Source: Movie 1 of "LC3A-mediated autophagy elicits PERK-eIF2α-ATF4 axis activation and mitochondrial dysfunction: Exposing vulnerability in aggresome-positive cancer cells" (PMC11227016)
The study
The authors switch on LC3A, an autophagy protein of the LC3 family that is silenced in many cancers, in CCHE-45 human choroid plexus carcinoma cells. These cells lack LC3A and naturally contain aggresomes (misfolded proteins enclosed by a cage of vimentin). The authors ask how LC3A affects aggresomes and protein quality control.

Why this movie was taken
It follows GFP-LC3A in living cells after its expression is induced with tetracycline, without serum starvation. The cells are most likely the stable inducible GFP-LC3A CCHE-45 line, as the caption says only "Movie 1". Green is taken to be GFP-LC3A; blue appears to mark nuclei, but the live dye is not stated. Single panel, live confocal imaging. The printed clock runs from 0.000 h to 30.678 h; whether 0 h is the moment of tetracycline addition or a later start of imaging is not stated. The coloured strip at the left edge is not explained. Scale bar 20 µm.

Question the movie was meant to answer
Once expression is induced, how do the level, pattern and location of GFP-LC3A in the cells change over time, if at all?

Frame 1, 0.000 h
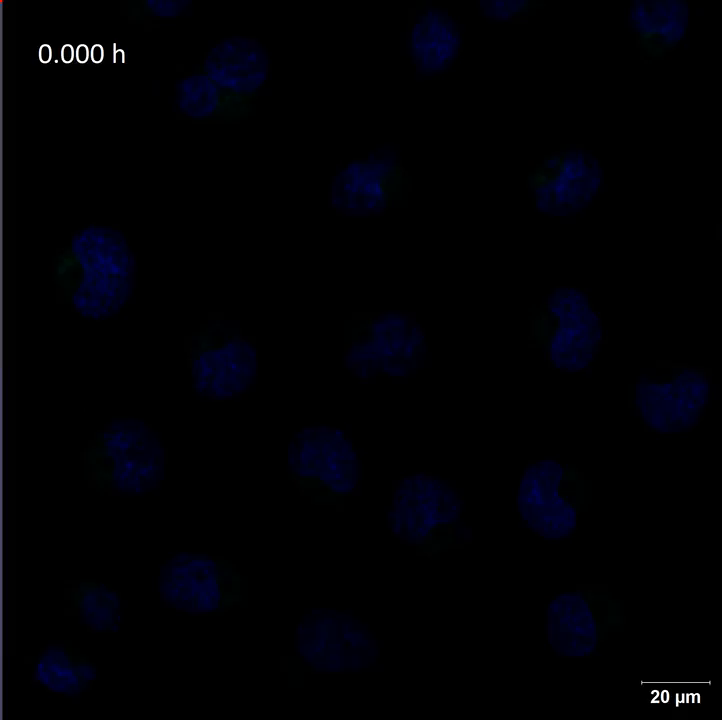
These choroid plexus carcinoma cells have silenced LC3A, and they gather misfolded proteins into an aggresome, a deposit caged by vimentin. In other cells, dynein carries such aggregates along microtubules to the centrosome, where the growing mass can dent the nucleus. LC3-family proteins start out soluble in cytosol and nucleus; once conjugated to phosphatidylethanolamine they sit on autophagosome membranes, where they help recruit cargo through receptors such as p62. Tetracycline now restores LC3A as a GFP fusion without starvation, so any puncta that form would reflect basal autophagy or the cells' own protein burden rather than nutrient loss, though overexpressed GFP-LC3 can also join aggregates without being lipidated.

At the start of the record the cells hold almost no GFP-LC3A: the nuclei, presumably marked by the DNA dye, stand out while the cytoplasm is nearly dark. Many nuclei are kidney-shaped or notched, and a very faint haze in the GFP channel lies beside several of them, often in the notch. That is where an aggresome would sit, but vimentin is not labelled and the centrosome and Golgi occupy the same place. The haze could be leaky or early GFP-LC3A, or autofluorescence; only a later rise there would favour the reporter.

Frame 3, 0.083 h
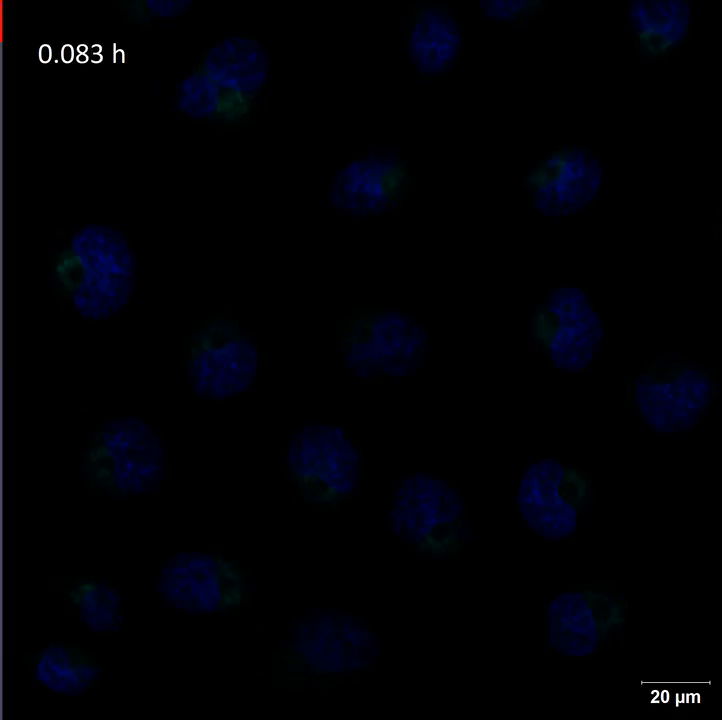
Within five minutes the GFP-channel signal beside the nuclei becomes clearer in most cells at once, but this is probably not a burst of new GFP-LC3A. Transcription, translation and GFP chromophore maturation together usually take longer than that, and the nuclear outlines change too, with several notches looking partly filled, so the focal plane has probably shifted. My earlier test, that a rise here would favour the reporter, was too simple: this one does not separate GFP-LC3A already made from autofluorescent organelles.

The clearer view does reveal organization. In several cells the faint signal forms a partial ring around a dark, round body a few micrometres across, pressed into the nuclear notch. The body could be an aggresome too dense for the signal-bearing material to enter, with membranes or vesicles gathered around it; a vacuole is another possibility. The rest of the cytoplasm stays nearly dark, so there is no sign yet of a large soluble LC3A pool.

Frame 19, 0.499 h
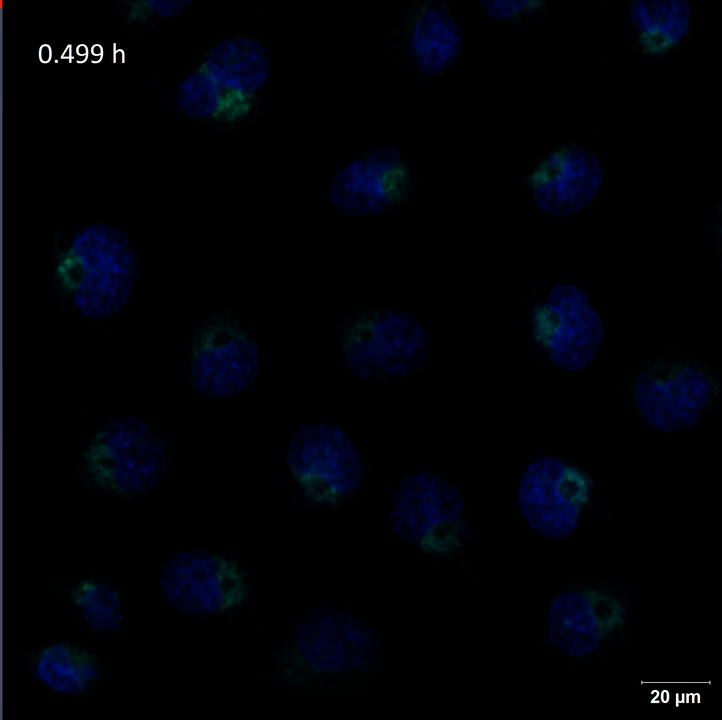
The cells are accumulating fluorescent material around the body in the nuclear notch. The signal climbs steadily over 25 minutes in nearly all of them while the nuclei keep their outlines, so the focal shift I proposed earlier cannot explain this continuing rise. It sharpens into a granular mesh, in some cells an almost closed ring, while the core stays dark and fixed in place. That suits vesicles or membranes crowded around a dense aggresome, though a vacuole is not excluded.

Soluble LC3A should spread through cytosol and nucleus, yet the GFP channel stays nearly dark there. If this is GFP-LC3A, induced before imaging began, it is being captured locally almost as fast as it appears, by lipidation or by binding aggregates. However, the same zone seems to brighten in the nuclear-dye channel too in several cells, so dye building up in lysosomes, or broad autofluorescence, may contribute.

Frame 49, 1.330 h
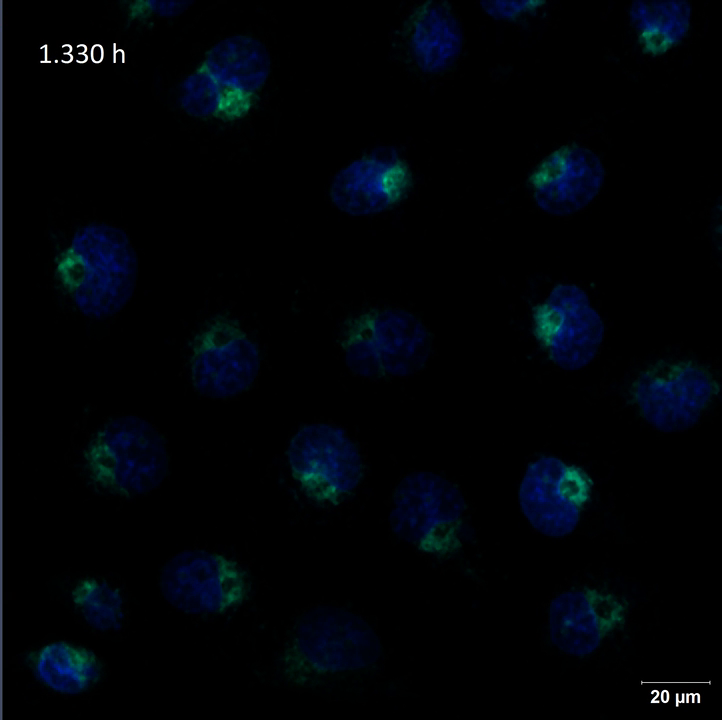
The cells keep loading the GFP channel around the body in the nuclear notch, and over these 50 minutes the rise is gradual, without a burst. Rates differ: some cells now have bright, dense collars, while others with similar nuclei remain faint. Such variation would suit uneven reporter induction, though it doesn't exclude uneven dye uptake. The collars have risen more in the GFP channel than in the nuclear-dye channel, which modestly favours accumulating GFP-LC3A over the lysosomal dye I raised earlier.

The core stays dark in the cells where it is clearly visible, so the new material still packs around it rather than entering. Signal also appears as thin lines in nuclear clefts, suggesting membrane along the folded envelope or a sliver of cytoplasm trapped there. The mesh could therefore include Golgi or ER membranes pushed around an aggresome as well as autophagosomes, which these frames cannot separate. The nucleoplasm and outer cytoplasm remain nearly dark, so no large soluble LC3A pool has built up.

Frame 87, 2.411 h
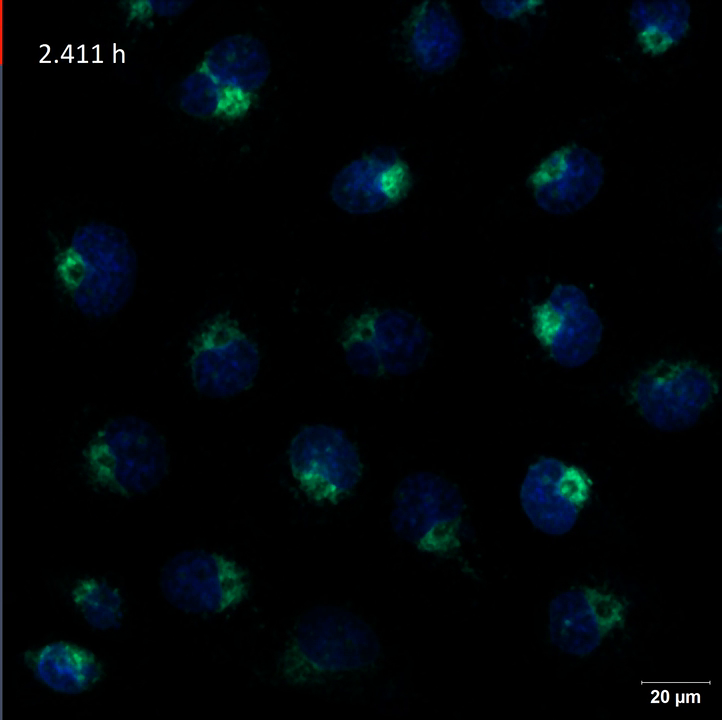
The cells keep adding GFP-channel material to the same perinuclear collars, so over this hour net supply still exceeds loss. The collars gain about half again, without a burst, and hold their places beside the nuclei, as expected of material anchored at the centrosomal region. GFP dims in acid, which would favour autophagosomes not yet fused, or bound aggregates. Yet in fixed cells of this line, re-expressed LC3A gathered around aggresomes together with the lysosomal protein LAMP2 (PMC5556083), so lysosome-related membranes may also be part of the collar.

The nuclei gain in proportion at least as fast, from a far lower level, and many now hold faint round foci that were first recognisable by about 1.3 h. They could be nuclear reporter, cytoplasm in envelope folds, or background.

Dark cores persist in several cells, though one looks less distinct from moment to moment, so light from material above or below could explain that as well as entry. A few faint specks now show farther out in the cytoplasm, but none can be followed inward, and no broad cytosolic pool has appeared.

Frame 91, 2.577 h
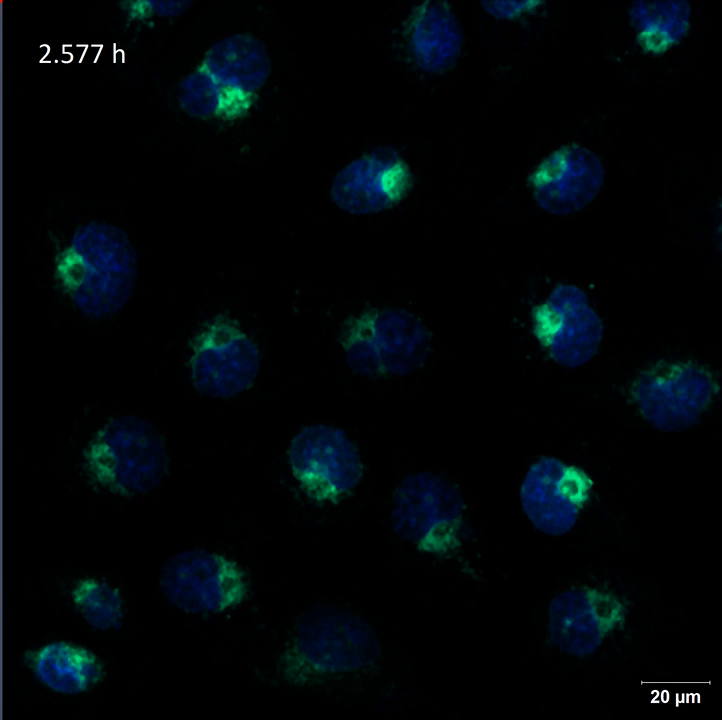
The cells appear to jump in brightness within one ten-minute step, but this is probably not a burst of LC3A capture. Every collar gains 15 to 30 percent, faint ones as much in proportion as bright ones, and the nuclear foci and nucleoplasm gain about a quarter at the same moment, while the nuclear-dye signal barely changes. New GFP-LC3A bound around the aggresome should not brighten three compartments by the same factor. The clock also begins to advance in ten-minute instead of five-minute steps here, so a change in how the GFP channel was recorded is the likelier cause. Levels before and after this point should not be compared directly.

The arrangement of the cells does not change. The dark cores persist, and a few are easier to see, including one in the faint collar of a cell with a deeply cleft nucleus, so the collar material still surrounds these bodies. A bright speck beside one nucleus, on the side away from its collar, stays almost in place, so not all peripheral structures are being carried promptly inward. The outer cytoplasm still shows no broad soluble pool.

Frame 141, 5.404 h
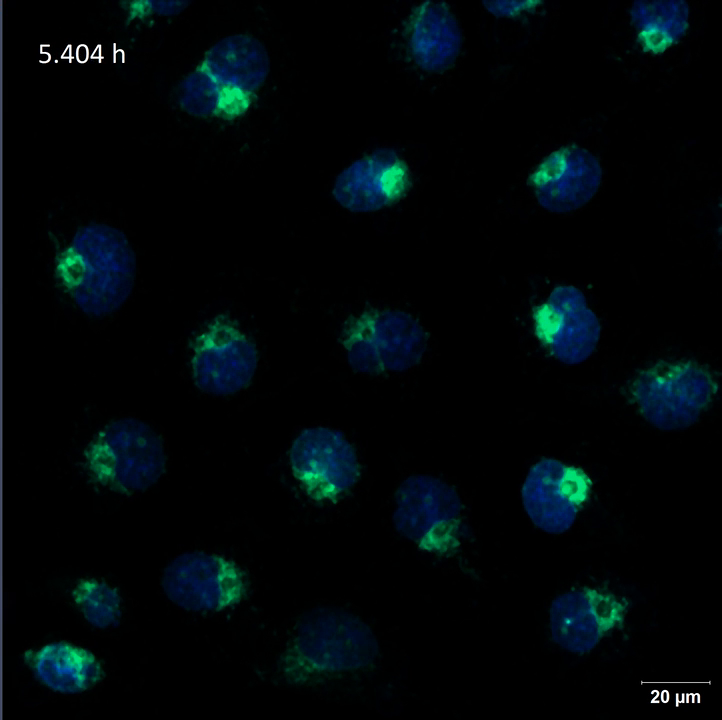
The cells gain about another quarter in the same perinuclear collars, but the rise is now much slower than in the first hours. If this is GFP-LC3A, supply and loss may be nearing balance; bleaching, or bright collars reaching the detection limit, could also hide further gain.

What stands out is how stable the arrangement is. Over nearly three hours the nuclei barely move, no cell divides, and the meshes keep their shape around dark cores. In other cells, individual autophagosomes usually last only tens of minutes, so the collar is either continually renewed on a fixed scaffold, such as an aggresome cage, or largely long-lived bound material. Unusually inert cells, stressed by dye or light, would look similar, and several nuclei seem slightly smaller, though focus may explain that.

The nuclei gain faster in proportion than the collars: the small round foci rise by about 40 percent and the nucleoplasm by about half, with no comparable gain in the nuclear dye. The foci are not new, but they are now bright enough to see easily in most cells. They could be nuclear LC3A, cytoplasm in envelope folds, or background. The cytoplasm still shows no broad soluble pool.

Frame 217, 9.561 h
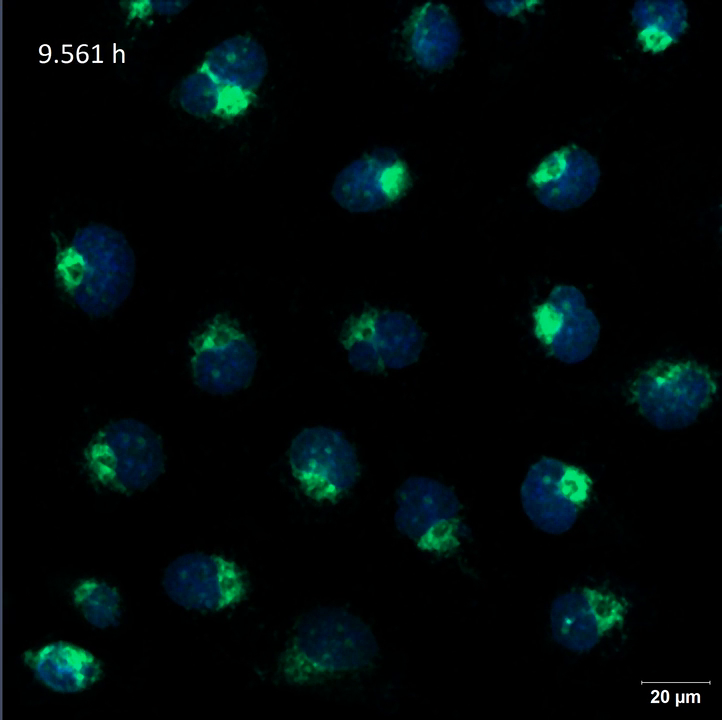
The cells still add GFP-channel material to the same perinuclear collars, but slowly: over four hours the typical collar gains about a fifth. Faint and intermediate collars account for this gain. The four brightest have nearly stopped rising because they are close to the detection limit, so their real load cannot be judged. If this is GFP-LC3A, supply remains ahead of loss.

Several dark cores persist, a few micrometres across, but the contrast with their rims has faded: in clear examples the core was about a quarter as bright as its rim at 0.5 h and is now closer to half. Entry of some reporter, overlying material and saturation could each contribute.

The mesh hardly rearranges: strands, gaps and even a thin peripheral process beside one nucleus can be recognised throughout. A pool of freely moving, short-lived autophagosomes should reshuffle that pattern, so much of the signal probably sits on a long-lived scaffold or in aggregate-bound material. Still, nuclei barely move and no cell divides, so generally inert cells remain a serious alternative.

The nuclear foci keep their places and, with the nucleoplasm, rise by about a third while the nuclear dye begins to fade. No broad cytosolic pool appears.

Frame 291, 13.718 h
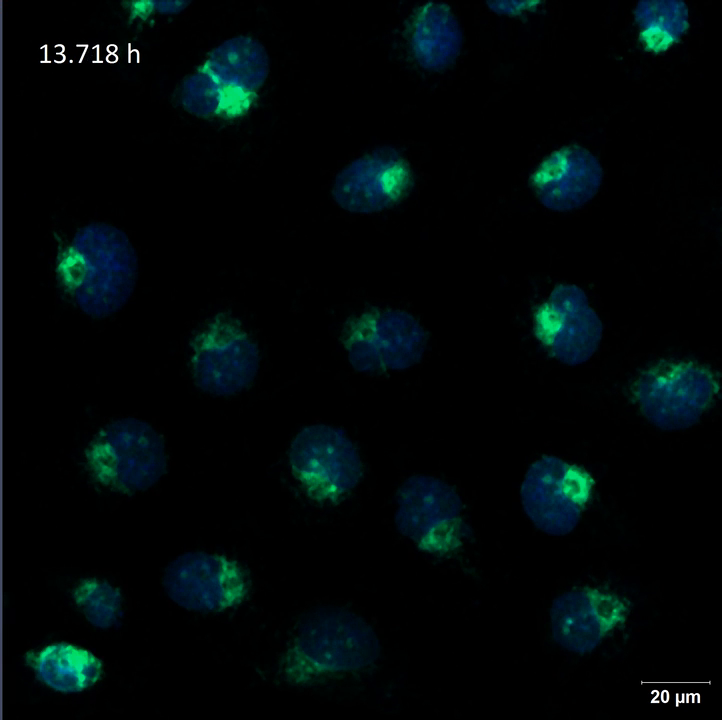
The cells go on building the collars for nearly three more hours, most by a further 5 to 15 percent, and the GFP-channel signal peaks at about 12.5 h. Then, in a single ten-minute step at 12.7 h, collars, nuclear foci and nucleoplasm all fall by about a fifth. For the next hour they rise and fall together, ending about a quarter below the peak.

This is unlikely to be autophagic clearance. Turnover in lysosomes should empty different collars at different rates and leave nuclear signal alone, whereas here every compartment of every cell moves by nearly the same factor. The nuclear-dye signal does not follow these jumps, so a shift of focus is not the simplest cause either; unsteady excitation or detection of the GFP channel fits better. Any true loss hidden beneath it would need a steady, collar-specific fall to show.

Dark cores reappear inside several of the brightest collars, in their former places. Their earlier loss of contrast was therefore probably at least partly saturation rather than material filling the body. The meshes, nuclear foci and nuclear shapes otherwise persist, and no signal spreads into the cytoplasm.

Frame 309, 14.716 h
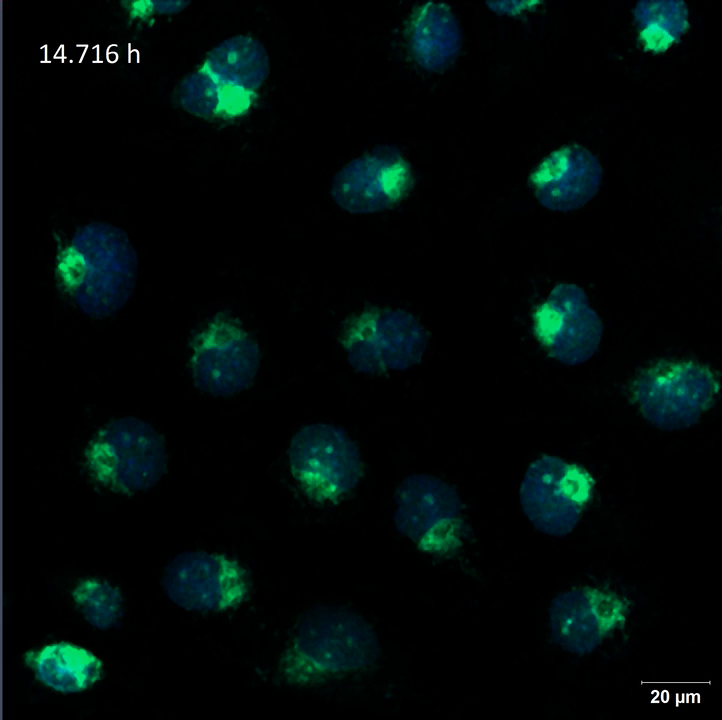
The cells are not clearing the GFP-channel material: within an hour all compartments recover together, the collars by about a fifth and the nuclear foci and nucleoplasm by about a third. Bleaching would not reverse, and real turnover should not rebound in every cell at once, so the fall at 13.7 h was mostly a change in detection of this channel. Nor is the recovery evidence of new synthesis, because jumps of 10 to 20 percent between successive images continue.

The recovery is not equal everywhere. The collars end on average about 7 percent short of their level before the fall, whereas the foci and nucleoplasm are back at theirs. The ratio of foci to collars, which a channel-wide change cannot alter, is therefore slightly higher than at 12.5 h. If this is GFP-LC3A, a small shift toward the nucleus is possible; dye conversion or background would look similar, since the nuclear dye keeps fading.

Collars, clefts and nuclei keep their shapes, and the outer cytoplasm stays nearly dark. The dark core stays clear in fainter collars and is again obscured in some of the brightest, as saturation or overlying light would predict.

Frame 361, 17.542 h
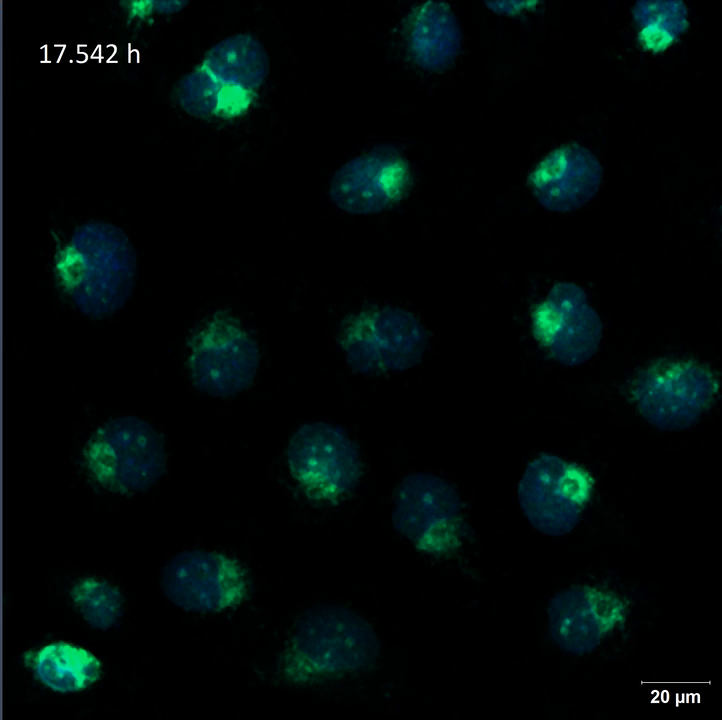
The cells' collars and nuclei begin to part ways. Over almost three hours the collars waver and end about a sixth dimmer, in 17 of 18 cells followed, while the round nuclear foci hold their brightness and the nucleoplasm dips only slightly. The foci rise from about 0.44 to 0.55 of collar brightness. Because earlier jumps moved all compartments together, this divergence is not just unsteady detection.

If this is GFP-LC3A, the collar pool may be starting to lose slightly more than it gains, while a nuclear pool is retained or grows. But brightness alone cannot separate slower synthesis from faster turnover; blocking lysosomal degradation or photobleaching a collar could. The collars keep their outline and the dark cores their places, and the enclosed bodies do not visibly shrink, so collar loss is not aggresome loss.

Many foci are round and lie away from the clefts, so folds of the envelope do not explain them. Nucleoli are one candidate, but in other cancer lines antibody staining found LC3A in nuclei and not in nucleoli (PMC4574774). Still no cell divides, so general inertness is not excluded.

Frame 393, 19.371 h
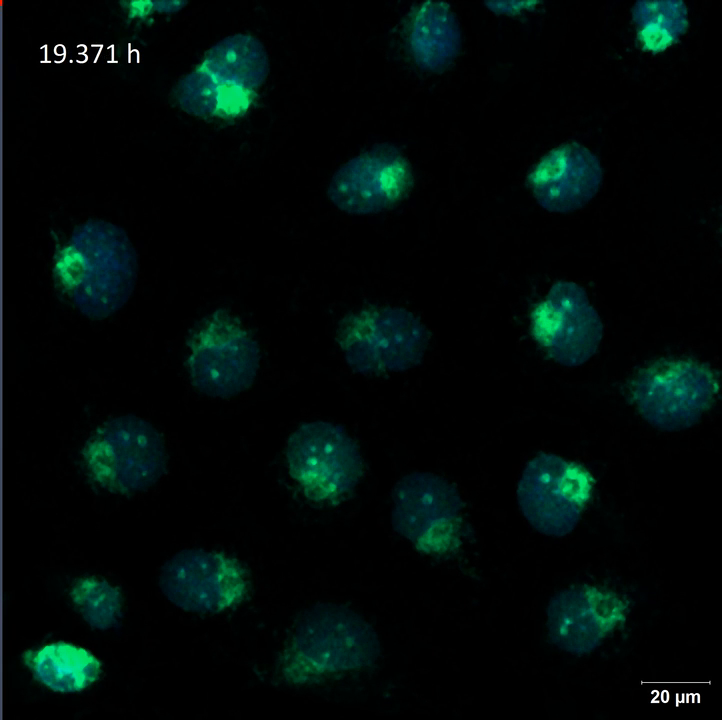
The cells' nuclei gain most in this interval: in all the nuclei followed, the round foci and the nucleoplasm brighten by about a third in the GFP channel, while the collars recover by only about a tenth. The nuclear dye keeps fading, so simple dye bleed-through does not explain the gain. A nuclear LC3A pool would suit it; in other cells soluble EGFP-LC3 is enriched in the nucleus and exchanges with the cytoplasm only slowly (PMC2843706). Dye that changes colour as it bleaches, or rising autofluorescence, could look similar.

Part of the shared rise is the wavering in detection seen before, but the foci climb from 0.55 to 0.67 of collar brightness, which such wavering cannot produce. A slight focus change may contribute, because the thin line in one deep nuclear cleft blurs and the collar mesh is a little softer while its outline stays in place. Dark cores persist in several collars. The outer cytoplasm remains nearly dark, so any uncaptured LC3A is not visibly accumulating there.

One small cell is packed with signal around dark gaps, now less distinct. It may be stressed or simply highly loaded, but it shows no visible breakdown.

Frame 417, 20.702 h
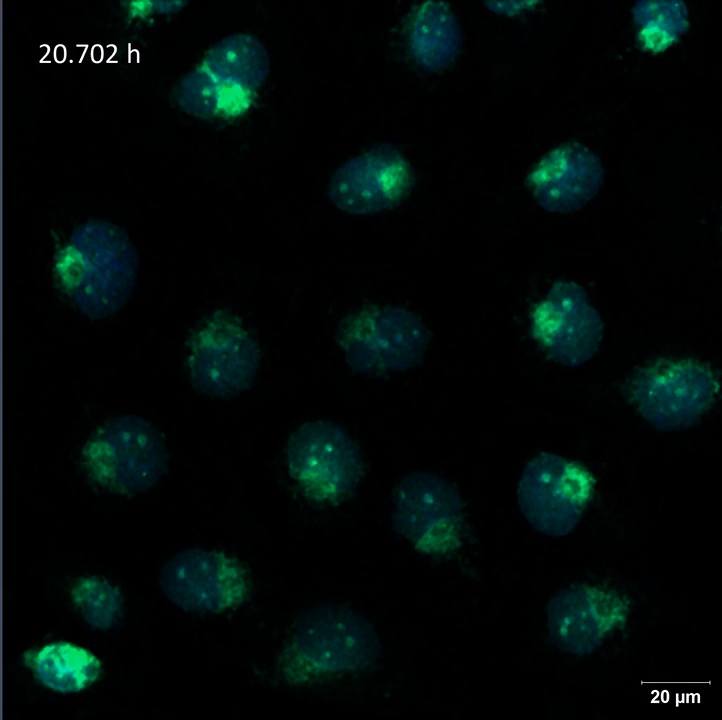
The cells show no clear biological change over the first hour of this interval; then, within the last half hour, collars, nuclear foci and nucleoplasm all dim together. Because cells with very different loads fall at once, unsteady detection of the GFP channel is a likelier cause than a wave of autophagic clearance.

The fall is not quite even. The collars end about 18 percent lower, the nucleoplasm 13 percent and the foci only 9 percent, so the foci continue to gain on the collars. The dip is therefore no argument against a nuclear LC3A pool: the nuclear share of the signal has grown even though its absolute level dropped. The round foci stay distinct and in place, as fixed structures would, though whether reporter or background makes them fluoresce is unresolved.

Focus may vary slightly too: the line in the deep nuclear cleft is clearer again, while dark cores sharpen in some collars and soften in others. The outer cytoplasm remains nearly dark, and the small, heavily loaded cell stays intact.

